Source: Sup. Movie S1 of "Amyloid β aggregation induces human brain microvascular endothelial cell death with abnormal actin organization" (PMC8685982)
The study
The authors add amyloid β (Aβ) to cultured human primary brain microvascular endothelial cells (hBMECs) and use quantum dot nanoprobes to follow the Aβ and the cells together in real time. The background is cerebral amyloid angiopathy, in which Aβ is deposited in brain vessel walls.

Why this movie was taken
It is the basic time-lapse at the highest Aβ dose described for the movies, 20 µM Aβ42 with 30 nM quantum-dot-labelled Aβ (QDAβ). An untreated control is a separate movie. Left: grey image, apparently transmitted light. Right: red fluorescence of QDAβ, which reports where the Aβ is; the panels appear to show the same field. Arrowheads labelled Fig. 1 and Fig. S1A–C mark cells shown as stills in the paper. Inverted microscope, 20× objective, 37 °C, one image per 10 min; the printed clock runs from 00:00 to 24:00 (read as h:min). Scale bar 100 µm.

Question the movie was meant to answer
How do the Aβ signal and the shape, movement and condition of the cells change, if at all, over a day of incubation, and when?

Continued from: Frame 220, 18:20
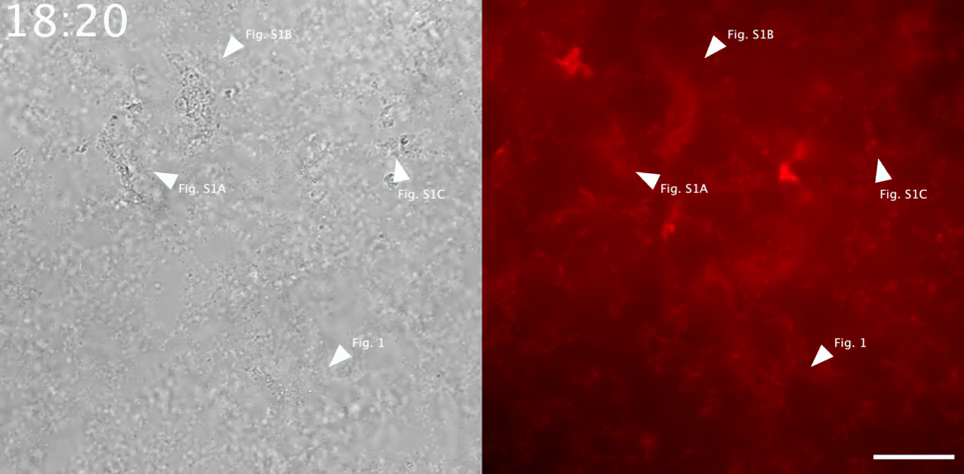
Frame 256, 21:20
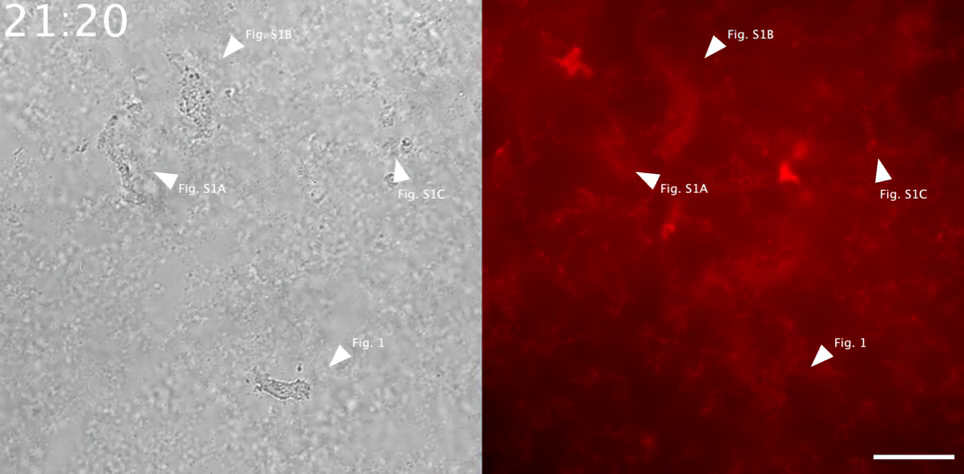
The endothelial cell at Fig. 1 becomes the fourth to collapse, so every marked site has now been hit within about twelve hours. It survives as a nearly transparent, granular centre until 19:50; by 20:20 it is a dark, sharply bordered body about 75 µm long in the same place. Actomyosin has probably pulled its thin lamella in around the nucleus, too fast for gradual shrinkage. A knob on its upper edge stands on a thin stalk by 20:50 and looks separate by 21:20, while short spikes mark its left end, probably retraction fibres still holding the dish. That repeats the beading and pinching of the S1A cell. The main body keeps its outline, so its membrane may still be intact and death is not yet shown.

The three older remnants stay in place without respreading. QDAβ around Fig. 1 shows no matching rise, so visible Aβ arrival again does not trigger the collapse; slow damage or unlabelled aggregates remain possible.

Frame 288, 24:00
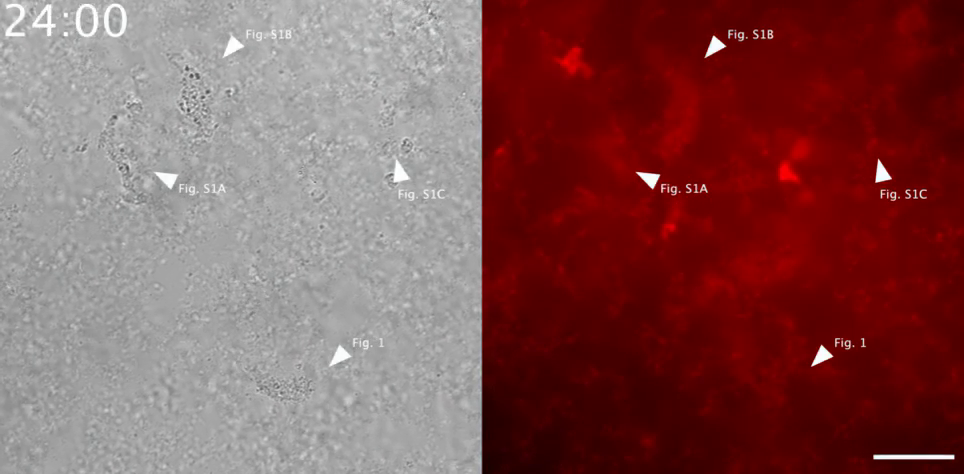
The Fig. 1 endothelial cell probably dies here, completing the sequence of contraction followed by lysis seen at the other marked sites. Its compact body holds a sharp border until 22:40, so the membrane was probably still a barrier for more than two hours after collapse. By 22:50 the border is gone, leaving a granular patch in the same footprint. Membrane rupture would let cytoplasm leak out and remove its optical contrast. The detached knob fades about ten minutes later, again as a separate compartment would, and the S1B remnant stays crisp, so a focus shift is unlikely. No lamella reappears by 24:00. Apoptosis-like contraction ending in secondary necrosis would fit, though no death marker tests it; in other brain endothelial cultures 10 µM Aβ42 caused apoptosis within a day and secondary necrosis by three days (PMC7681048).

QDAβ again shows no matching jump. Over the day, visible Aβ gathers fastest in the first four hours and then keeps rising more slowly; the S1B band has roughly doubled its contrast since 04:10. The marked cells fail one by one from about 9 to 23 hours. That lag fits slow toxicity from bound or unlabelled Aβ, but this movie alone cannot separate it from culture or imaging stress.

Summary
Aβ42 assembles and settles onto sparse brain endothelial cells and the dish between them, and the marked cells later fail one at a time. In the first two hours the cells retract and respread their edges. A bright QDAβ clump lands left of S1C by 00:30, grains cover the field from about 01:00, and QDAβ clouds form over the S1B and S1A cells from about 01:30. Local QDAβ texture rises throughout: fastest in the first four hours, then slowly to 24:00.

The marked cells contract abruptly: S1B at 09:20, S1A at 12:00, S1C at 16:40 and Fig. 1 at 20:10. Each loses its sharp outline (12:20, 13:50, 17:50–18:10 and 22:50) and leaves a granular remnant that does not respread. Contraction followed by membrane rupture is likely, but there is no death marker.

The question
The movie answers the timing and appearance clearly, the cause only partly. QDAβ goes from diffuse (00:00) to a few deposits (01:20), then to a mottle on and between cells (12:20) that is still strengthening at 24:00. Cells first reshape reversibly (S1A compact at 01:20, broad at 04:10), then collapse without recovery. Aβ gathering precedes collapse, but no QDAβ jump times it. The untreated control shows one cell still moving at 24 h, and in a 10 µM Aβ movie one cell is still extended at 24 h. Both favour a dose-dependent Aβ effect over culture or light stress, but the control shows no fluorescence channel and few cells. Aβ42 oligomers can kill brain endothelial cells elsewhere (PMC7681048).

The falling diffuse signal is weak evidence of Aβ leaving solution: in the 10 µM movies it falls 31–44% in two hours, hours before most aggregate structure appears.

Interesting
1. Aβ may tether cells. The S1B cell withdraws onto its QDAβ-coated side, and the Fig. 1 patch narrows and shifts about 10 µm with the cell before collapse, yet the S1A patch stays behind. Confidence is low to moderate; track membrane-labelled cells with confocal QDAβ.

2. Collapse precedes apparent rupture by about 1–3 h at all four sites, despite onsets spread over eleven hours, and a thin bubble swells from S1B as it loses its outline. Once started, death may follow a shared programme, such as apoptosis with secondary necrosis. Confidence is moderate with four cells; add caspase and membrane-permeability dyes, then caspase or ROCK inhibitors.

3. The remnants stay in place, S1A's for about ten hours, and the transmitted-light pattern becomes almost fixed from about 05:00 apart from the collapses, whereas the control cell keeps changing shape. Settled Aβ may glue cells down, though grains could hide thin moving edges. Confidence is low; test whether gentle flow removes remnants with and without Aβ.

